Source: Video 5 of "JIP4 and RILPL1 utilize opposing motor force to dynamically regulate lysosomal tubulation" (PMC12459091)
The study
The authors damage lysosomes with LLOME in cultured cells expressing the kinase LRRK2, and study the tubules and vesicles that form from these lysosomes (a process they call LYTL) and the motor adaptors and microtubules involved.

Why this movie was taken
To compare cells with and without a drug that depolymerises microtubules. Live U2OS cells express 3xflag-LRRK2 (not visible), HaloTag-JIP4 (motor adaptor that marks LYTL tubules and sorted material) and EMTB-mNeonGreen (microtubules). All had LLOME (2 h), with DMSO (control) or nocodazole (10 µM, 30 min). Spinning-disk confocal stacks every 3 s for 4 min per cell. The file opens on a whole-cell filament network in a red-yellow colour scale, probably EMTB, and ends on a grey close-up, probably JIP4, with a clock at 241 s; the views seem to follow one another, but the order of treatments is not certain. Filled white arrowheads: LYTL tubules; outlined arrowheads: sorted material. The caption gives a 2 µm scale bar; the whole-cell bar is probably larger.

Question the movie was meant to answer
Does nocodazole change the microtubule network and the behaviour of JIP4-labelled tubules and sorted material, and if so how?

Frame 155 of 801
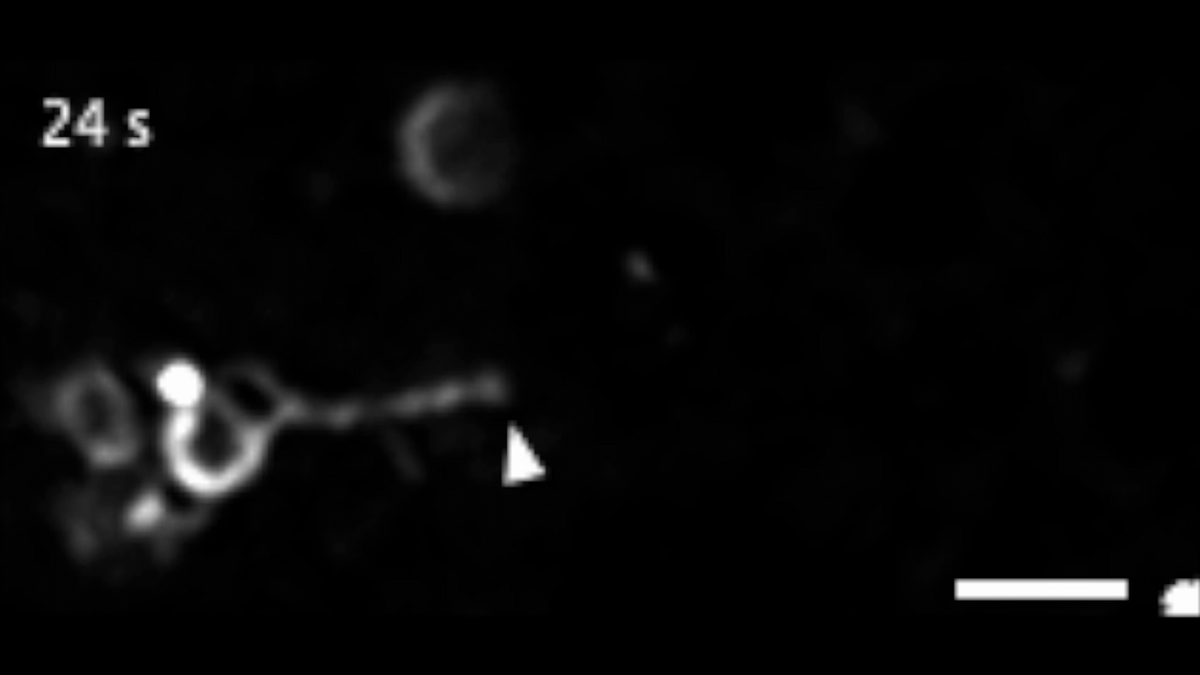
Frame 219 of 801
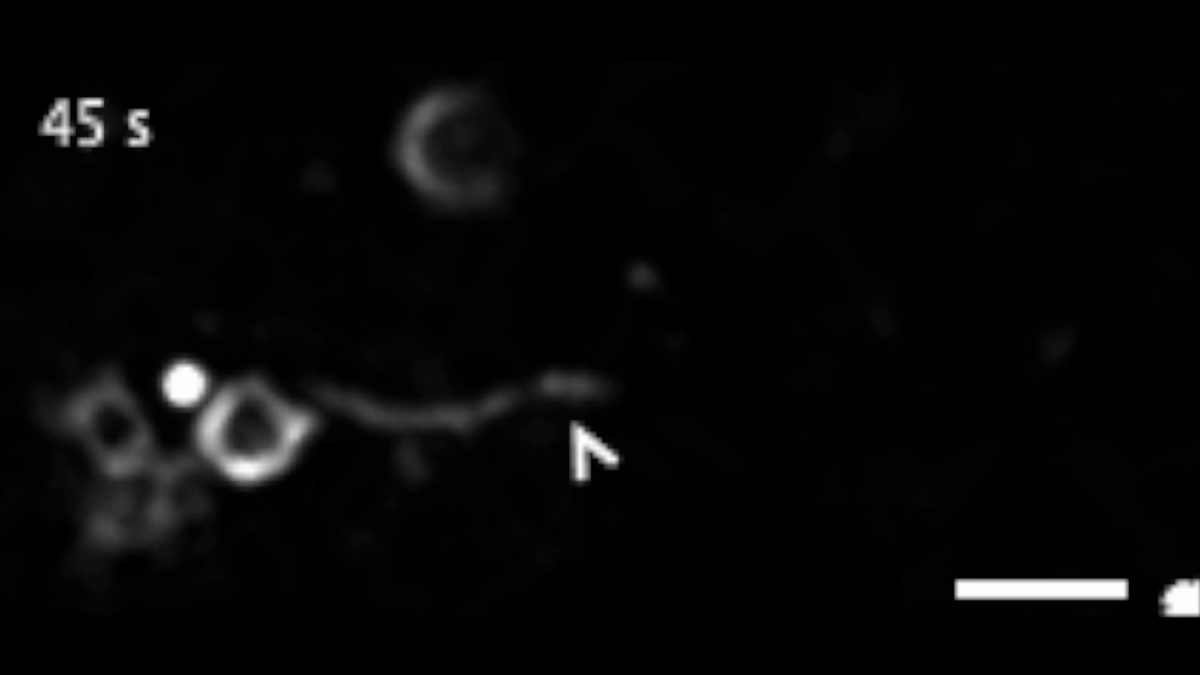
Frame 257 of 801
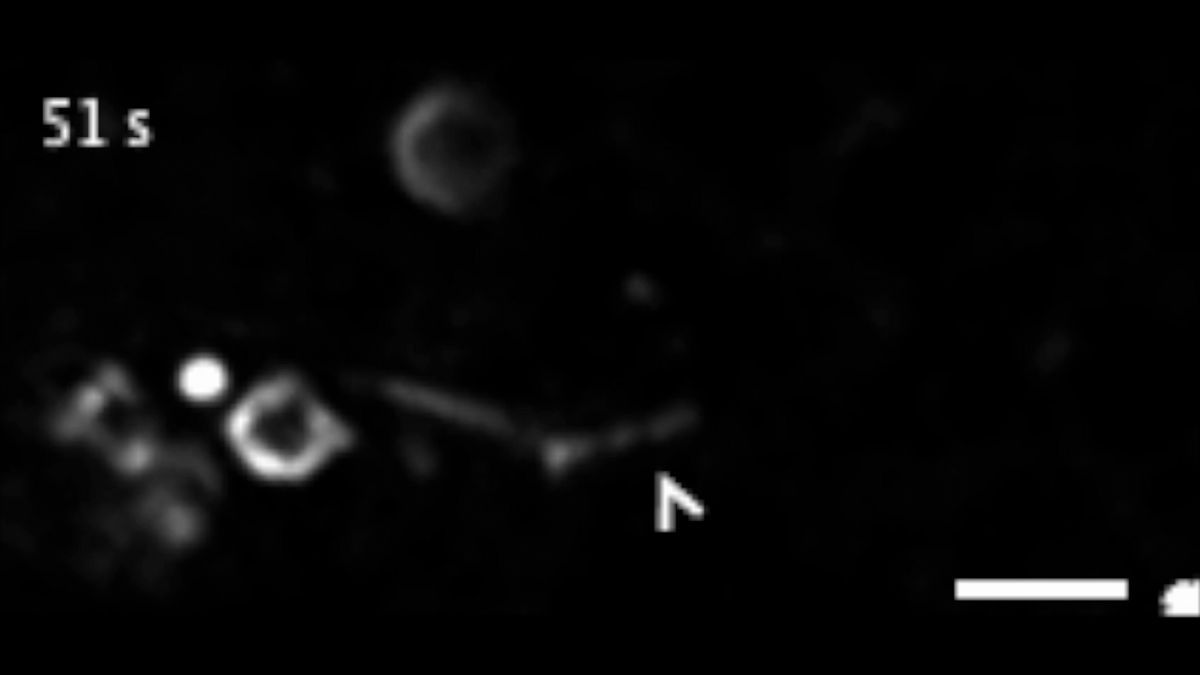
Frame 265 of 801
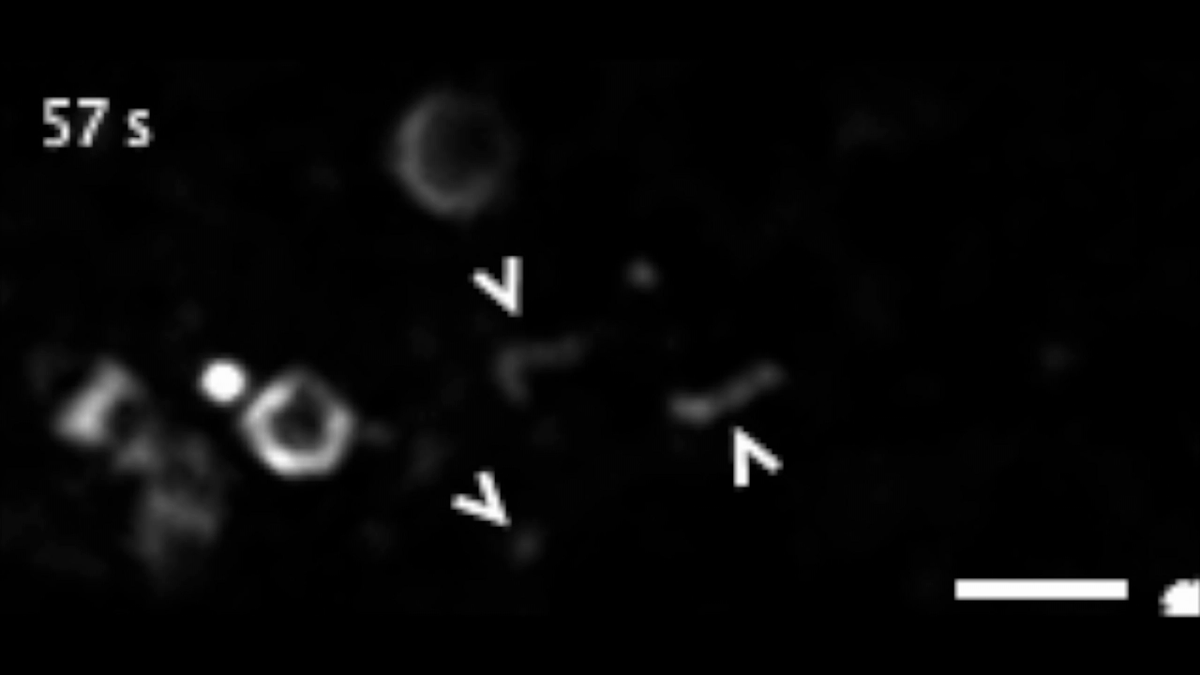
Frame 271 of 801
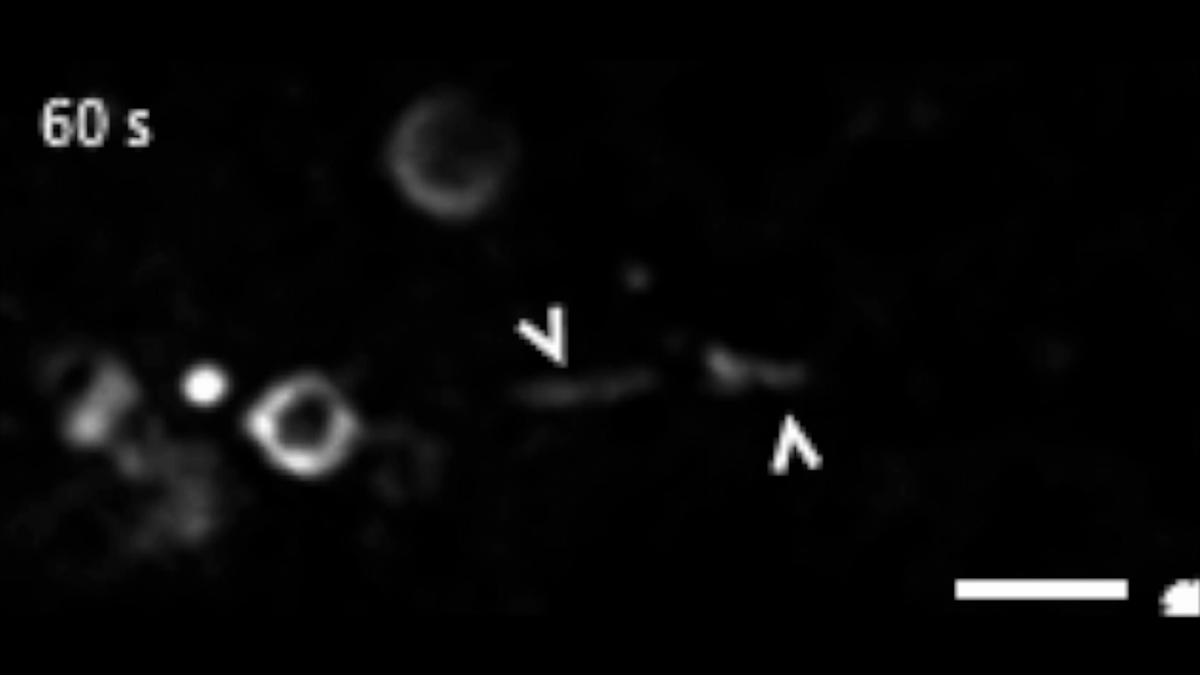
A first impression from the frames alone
The parent lysosome stays put while its tubule is pulled, then starts travelling outward when the tubule separates. Seen: the lysosome centre barely moves between 24 and 42 s, although the attached tubule is extending. It has shifted outward by 45 s, when the gap appears, and has moved roughly 0.6 µm by 51 s. It then continues to about 1.8–2 µm before stopping near 96–99 s. My earlier average of 0.03 µm/s from 24 s hid this onset. Established: a vesicle held under tension by a pulled tubule should recoil away from the pull, or not move, when the tubule is cut. Inference: forward motion after the cut suggests that scission coincides with release of a hold on the lysosome, or that motors at the remaining pointed stub now move the whole organelle along the tubule's track. Scission could thus switch the lysosome from an anchored donor to a mobile cargo.

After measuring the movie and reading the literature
Damaged lysosome moves off as tubule detaches
In the one event that could be measured, a damaged lysosome that had crept slowly while drawing out a tubule sped up five- to sixfold in the tubule's direction as the tubule came away; whether the cut caused this is untested.

The tests that would decide the cause - many tracks aligned to scission, a membrane marker, laser cuts - cannot be run on these files. What remains is one event in one cell (1 of 1 scorable; 0 of 4 other movies opened show a tubule leaving a visible parent at its neck).

In that event the motion is real. The damaged, JIP4-coated lysosome creeps at 0.011 um/s at 24-42 s while its tubule is drawn out, moves at 0.061 um/s at 42-54 s, pauses, runs again at 0.032 um/s at 63-96 s and stops. A dim dot keeps its place in x and the weakly coated neighbour drifts slightly the other way, so the stage did not move. Lysosomes in the single nocodazole cell move under 0.2 um in 12 s, against about 0.7 um here.

Several measurements speak against a clean switch. The cut is not a sharp instant: the neck dims over 45-51 s, and depending on threshold the two parts come apart between 45 and 51 s. The lysosome had then already gone 0.20-0.37 um. The tubule tip, nearly stalled at 33-42 s, moves outward over the same seconds, as one shared pull or a thin tether would give. The lysosome also starts again at about 63 s without a cut, after a faint thread appears at its stub. A bright spot beside it shifted about 0.5 um outward at 42-57 s and then went back, so part of the shift may be local.

Other measurements speak against the shared pull that I favour. At 24-33 s the tip advanced at about 0.09 um/s and the lysosome only crept; the tip outruns the lysosome; the lysosome does not slow when the gap is clear; and the bridge at 48 s appears only at the lowest threshold, where blur could imitate it. These leave room for the release of a hold.

Absence of recoil says little, because the tubule was already bent at 36-42 s. The slow phase is seen for only 18 s.

The paper prints this event in Fig. S4F, the displaced lysosome visible, but I found no discussion or measurement of it. The nearest opened paper reports that tubule fission triggers movement of early endosomes (PMC3091875); new here is only the 3-s timing in one damaged lysosome.

Verdict: a true single-event observation, cause undecided. Shared pull or towing about 40%, release by separation about 25%, coincidence with ordinary stop-and-go transport about 25%.

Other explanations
1. Separation releases a hold, or leaves the stub's motors the whole organelle (first reader). For: onset within 3 s of the first neck notch; fastest run of the track; tip advance at 24-33 s did not carry the parent along. Against: second run at about 63 s with no cut; creep at 24-30 s while attached; 0.20-0.37 um moved before the gap is clear at all thresholds; nearby spot shifts too. About 25%.
2. Ordinary stop-and-go lysosome transport that happened to start then. For: speed changes near 42, 57, 63 and 96 s, only one at a cut; n = 1. Against: fastest run, and a 3-s match. About 25%.
3. Local flow, or release of the lysosome from its JIP4 cluster. For: spot moves about 0.5 um the same way, cluster perhaps 0.2 um. Against: spot turns back while the parent goes on; dot and weak neighbour do not follow in x. About 8%.
4. Stage drift, splicing or tracking error. Against: dot and neighbour, 3-s clock, two trackers agree. About 2%.
'No recoil' is weak evidence for a hold: the tubule is already wavy and bent at 36-42 s, so it may have carried little tension.

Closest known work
Nearest opened: PMC3091875 (keyword passages), Mesaki 2011, 'Fission of Tubular Endosomes Triggers Endosomal Acidification and Movement'. Same: residual compartment said to become motile on microtubules after its tubule is cut. Differs: early endosomes, inferred by blocking fission with dynasore and washing out, minutes scale, ends perinuclear. Left as new: one damaged lysosome, timed at 3 s to its own neck separation, moving in the tubule's direction.
PMC12459091 (source paper, opened): opposing JIP4 and RILPL1 forces on tubules and perinuclear clustering; no parent tracks found.
PMC11245118 (opened at keywords): INF2 changes organelle fission and motility; no motion at the moment of tubule separation in the passages read.
PMC8316374, SNX19 (abstract only): ER tethers restrain endolysosome motility.
PMC5412567 (abstract only): ER contacts promote endosomal tubule fission.
PMC11188082 (listing only): preprint of the source paper.

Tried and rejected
Stage drift (rejected: dot and neighbour). Splicing or reordering (clock steps of 3 s; repeated frames are presentation holds). Ring fit of the weak neighbour was noisy in x, so its centroid was used there. Rigid shift of the left cluster is unreliable because its shape changes; weak hint only. The v2 RILPL1 parent was tracked by its orange overlay: it shifts by some tens of pixels around 54-75 s, near the distal tubule break, but the overlay changes shape, no scale was measured and the cut is far from the neck, so it counts neither way. First multi-object script failed, redone.

